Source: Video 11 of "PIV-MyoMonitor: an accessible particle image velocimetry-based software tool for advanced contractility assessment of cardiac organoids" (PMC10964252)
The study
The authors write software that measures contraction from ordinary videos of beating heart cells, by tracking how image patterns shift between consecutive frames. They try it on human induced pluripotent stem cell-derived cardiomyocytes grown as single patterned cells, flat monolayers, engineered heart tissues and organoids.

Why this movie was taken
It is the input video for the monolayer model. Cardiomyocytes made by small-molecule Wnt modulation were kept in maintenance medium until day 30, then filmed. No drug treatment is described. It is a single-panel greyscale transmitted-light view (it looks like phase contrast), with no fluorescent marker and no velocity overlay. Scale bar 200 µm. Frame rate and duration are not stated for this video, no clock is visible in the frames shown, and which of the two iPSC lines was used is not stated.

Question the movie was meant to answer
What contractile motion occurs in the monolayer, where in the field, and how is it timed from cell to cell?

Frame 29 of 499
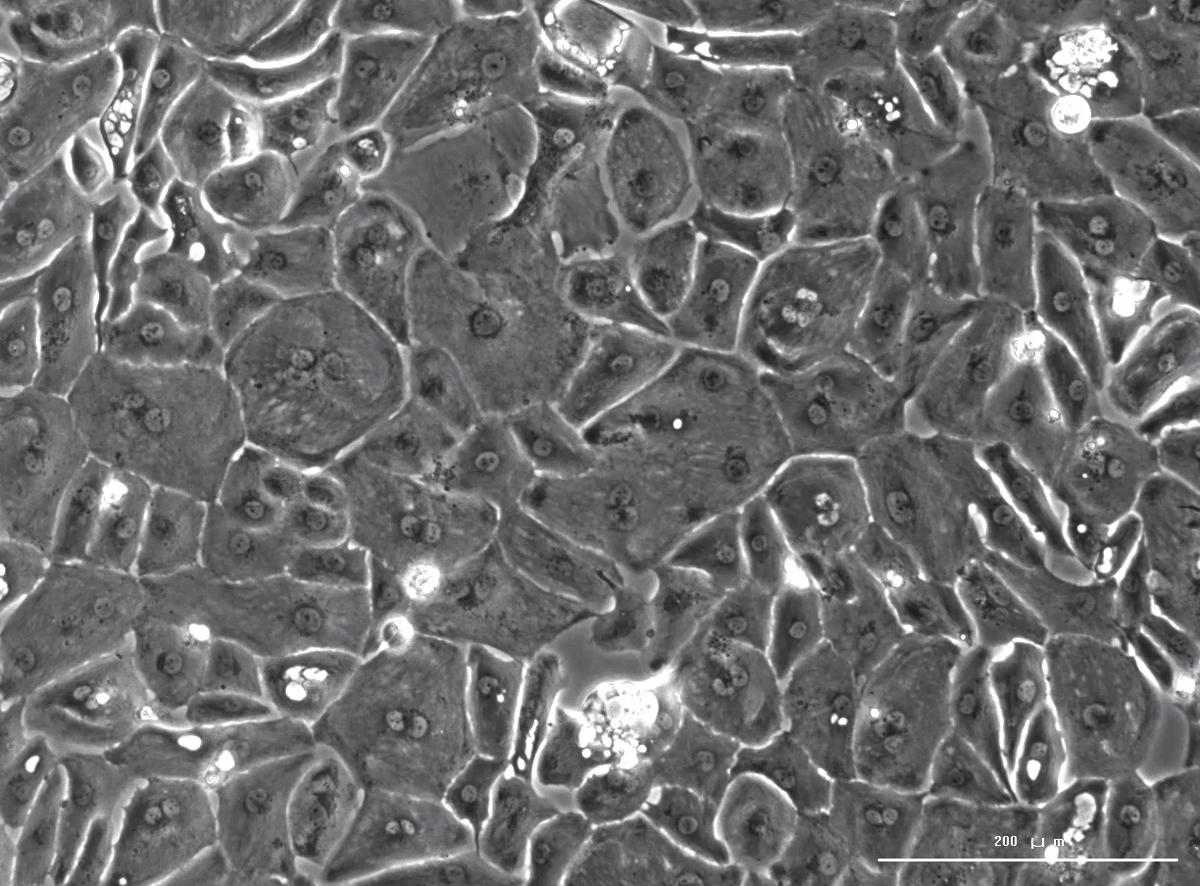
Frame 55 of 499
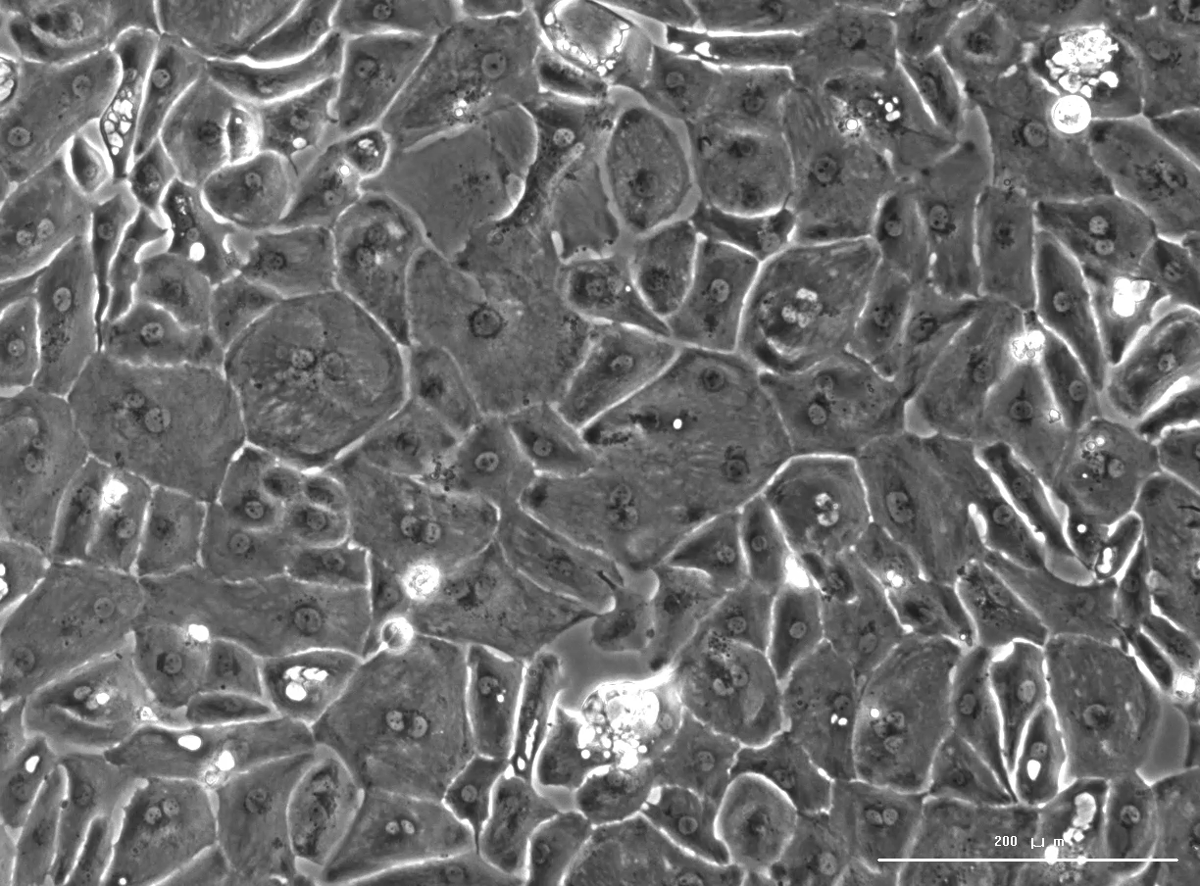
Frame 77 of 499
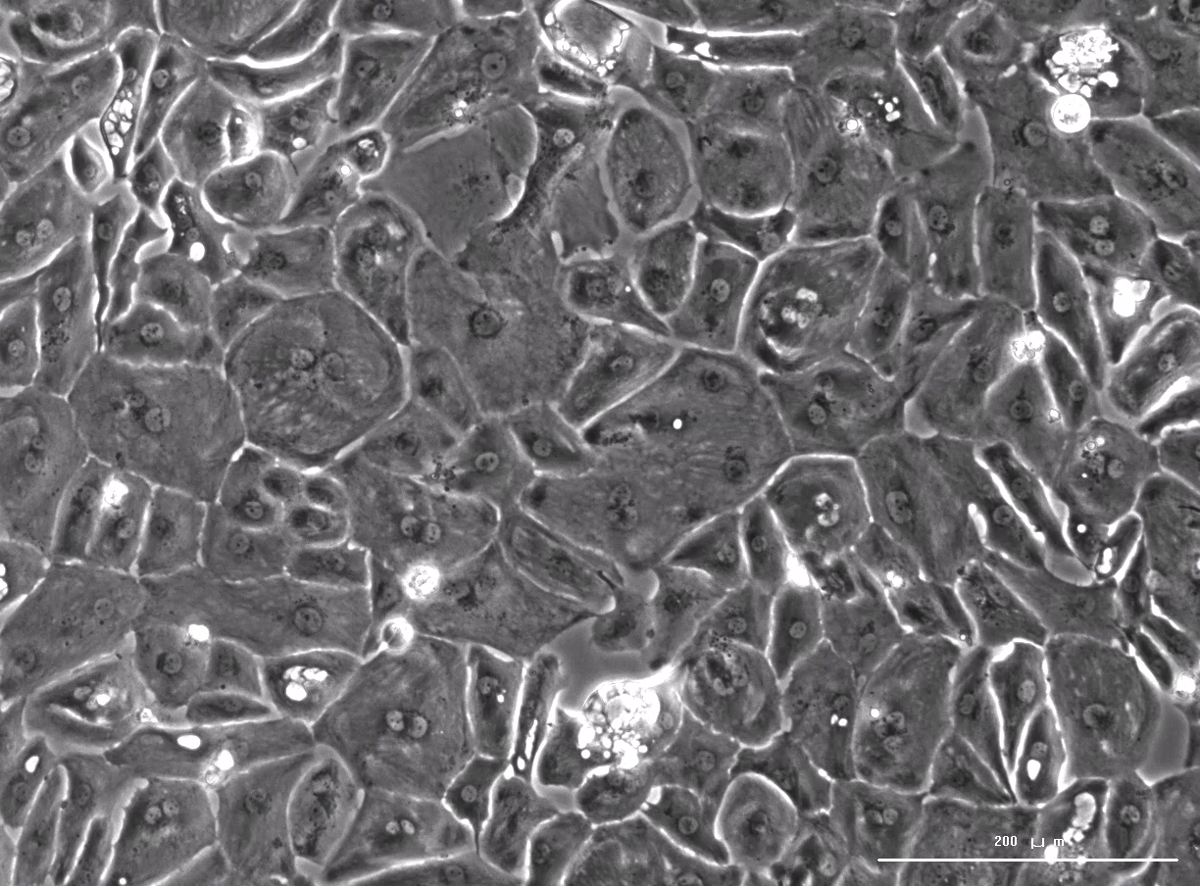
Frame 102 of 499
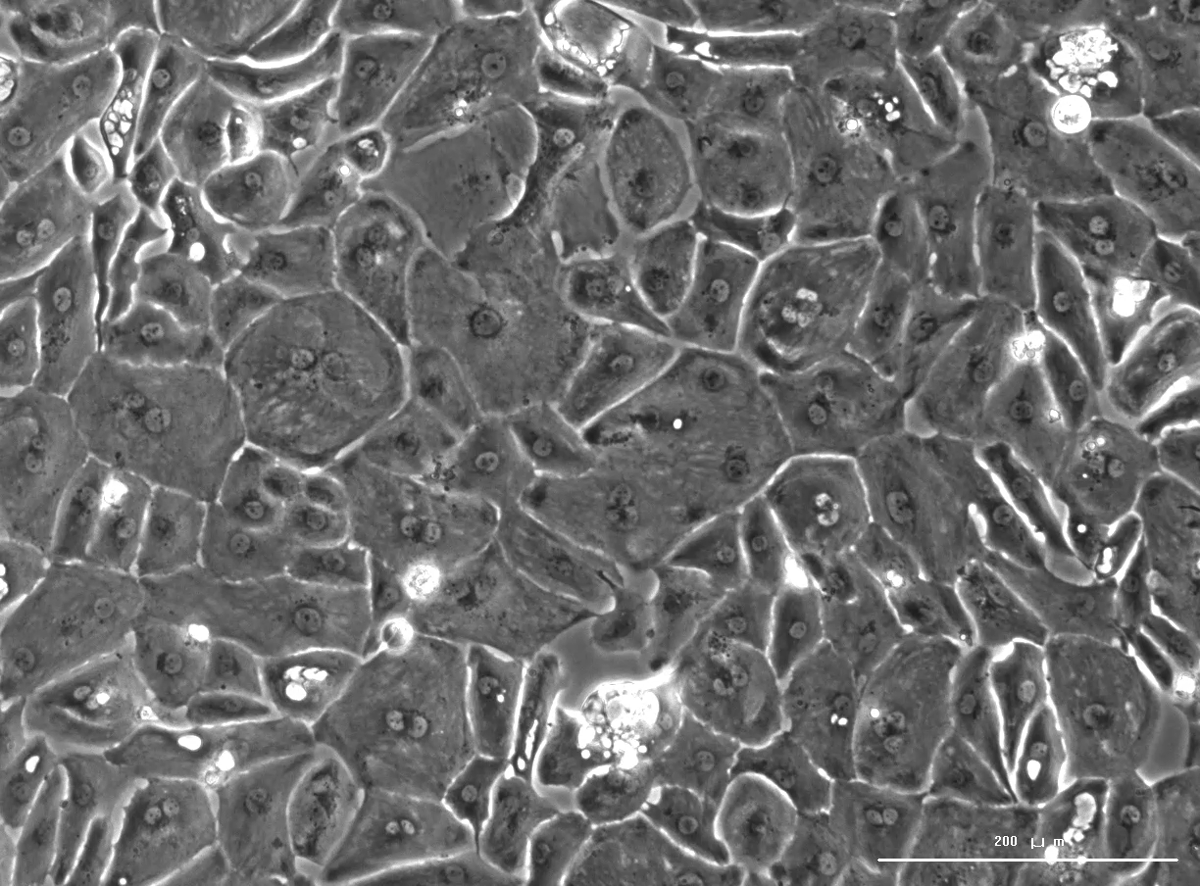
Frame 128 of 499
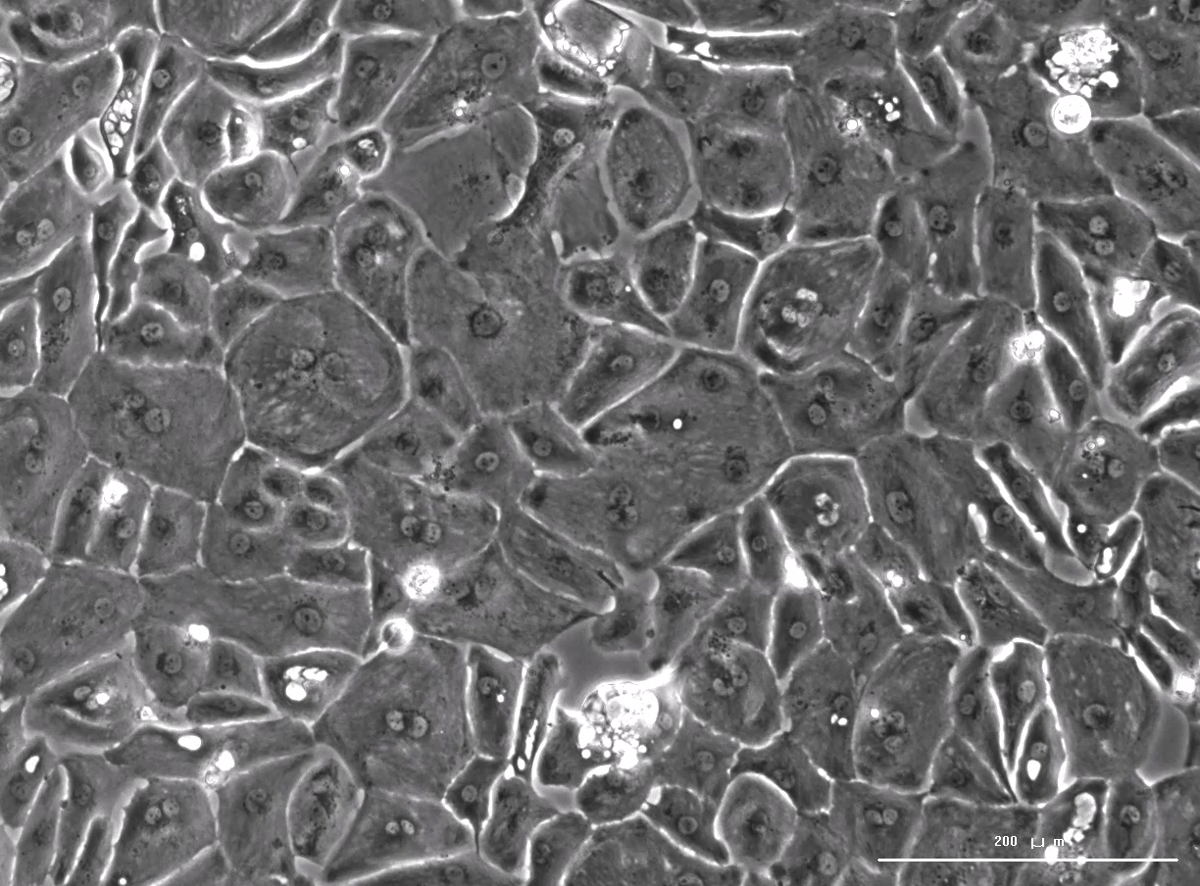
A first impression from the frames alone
Two separate rounded bodies twitch once per cycle at nearly the same late phase, just before the sheet fires. My frame-by-frame notes put the upper-edge body's lone twitches at about 61, 135, 170, 281, 317, 391 and 464. That is about 27 to 30 frames after each sheet onset, or equally about 6 to 9 frames before the next one. The left-edge body twitches near the same phase, sometimes a few frames earlier (131 against 135, 351 against 355, 275 against 281). Two bodies far apart sharing a phase suggests that the sheet sets their timing. Inference, three readings: (1) aftercontraction from delayed spontaneous calcium release; (2) one very delayed conducted response per beat through a high-resistance junction; (3) weakly coupled oscillators locked one-to-one with a phase lead. Because the sheet's intervals vary by only a few frames, this movie cannot tell lag from lead. The contact sheets are too coarse to show the twitches, so this rests on the notes.

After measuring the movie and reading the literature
Odd heart-cell clumps twitch between sheet beats
In one sheet of lab-grown human heart cells, four bright, blister-filled clumps each gave an extra twitch of their own between sheet beats in all 13 cycles filmed, apparently timed by the sheet's previous beat, though what causes the twitch is untested.

No calcium, voltage, pacing or drug test exists for this movie, so what causes the twitches is untested. What can be seen is their timing.

A sheet of human stem-cell-derived heart cells contracts about every 37 frames with little jitter (SD 0.63 frame). Between beats, the first reader noted lone twitches in two rounded, vesicle-filled bodies. They are real: the upper body twitches in 13 of 13 cycles and the left body in 13 of 13, each for 2-5 frames and well above noise. A movement pattern unlike the sheet's argues against passive bobbing. Compression produces field-wide jumps every 16 frames, which do not explain local twitches.

A search of the whole field finds four such foci, all refractile: the two reported, an upper-right cluster (13 of 13) and a lower body (14 events, every cycle). They do not share one phase. Upper and upper right are tightly timed (lag 28.8 +/- 0.9 and 31.6 +/- 1.9), left is looser (26.7 +/- 3.4), and the lower body is earlier and erratic (phase 0.53). Lags of different foci are uncorrelated, so "nearly the same phase" is an average, not synchrony.

Does a twitch follow the last beat or anticipate the next? Spread cannot say. Memory can help. In upper, left and upper right, one cycle's timing error does not carry to the next (slopes -0.06, -0.25, -0.39), unlike a free runner seen through the same windows (p 0.045 or less in 3 of 3). But tightness of lag beats that free runner only in upper (1 of 3), and a weakly coupled oscillator is disfavoured in left and upper right yet not in upper. An earlier regression and an apparent recovery curve in upper and left did not survive this check; upper right went the opposite way. I put timing by the preceding beat at about 65%.

The lower body contracts promptly with the sheet in 11 of 13 beats; both failures follow its own twitch by about 4 frames, and none of the 11 others does (p 0.013). For that body this suggests coupling and refractoriness, and argues against one long conduction delay. Aftercontraction and a reset local pacemaker remain, near even.

The paper calls the monolayer unsynchronised but neither describes nor plots these twitches. Time-locked extra contractions in drugged rat trabeculae and resetting of human spheroids are known. This is a new case of a known kind, in one movie. Calcium imaging during pacing would decide it.

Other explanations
Reset or entrained local pacemaker (modulated parasystole), about 29% overall. For: one event per cycle in three foci, refractory-like failure in the lower body (2 of 2 short leads), resetting known in hiPSC-CM spheroids. Against: shorter lower-body latency after captured beats (n=2 uncaptured).

Weakly coupled oscillator with partial memory, about 20%. For: not excluded in upper (p 0.19-0.34 for coefficients 0.3-0.9). Against: coefficients of 0.5 or more are disfavoured in left (p 0.02-0.05) and upper right (0.015-0.022); lags of different foci are uncorrelated.

One very delayed conducted response per beat, about 6%. Against: the lower body also responds at onset in 11 of 13 beats and left did once; the delay would be about 1.5-2 s (inferred frame rate). Still open for upper right, which shows no clear prompt response.

Free-running foci with chance 1:1 period, about 3%. Against: a check, 3 of 3 on serial correlation; but lag spread alone rejects it in only 1 of 3.

Mechanical triggering by sheet relaxation, about 3%; untested. Passive motion, codec, drift or debris, under 3%. Foci driving the sheet, under 2%.

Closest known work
Nearest opened: PMC6062622 (passages): rat trabeculae, extra spontaneous contractions at preferred latencies after each stimulated beat (310, 578, 702 ms). Same: time-locked aftercontractions. Different: caffeine plus isoproterenol, rat, shorter latency, many cells recruited together. What is left as new: four localised foci in one undrugged human iPSC monolayer, each with its own latency, all in refractile vesicle-filled bodies.

PMC12900431 (passages): hiPSC-CM spheroids reset and entrained by optical pacing; model with sinus beats blocked after an ectopic beat. Same: resetting, refractory failure. Different: engineered spheroids, imposed pacing.

PMC3656860 (passages): model of spontaneous calcium release after an action potential, a refractory period then random waiting. Theory, not an observation.

PMC9299844 (passages): multiphasic contraction in hiPSC-CM monolayers on rigid substrates with uniform action potentials; changes are during contraction, not isolated diastolic twitches.

PMC11221812 (passages): double beats in about 2% of recordings, excluded.

PMC3433449 (passages): DADs in CPVT iPSC-CMs; disease line, electrical record.

PMC5797104 (abstract opening only): mechanical entrainment of cardiomyocytes.

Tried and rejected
Codec keyframes as cause: rejected. Synchrony between foci: no significant pairwise lag correlation in 6 of 6 pairs. Lag versus lead by spread: undecided. Interval-on-lead slopes: withdrawn as biased toward 1; replaced by lag(n+1)-on-lag(n) with a window-conditioned null. Response-versus-lead in upper and left: withdrawn after baseline control; upper right went the other way. A first automatic pick for the lower body took sheet-onset contractions as lone twitches (102.5, 249.5); corrected in checks. Phase-correlation shifts failed on a library argument; replaced by gradient least squares.

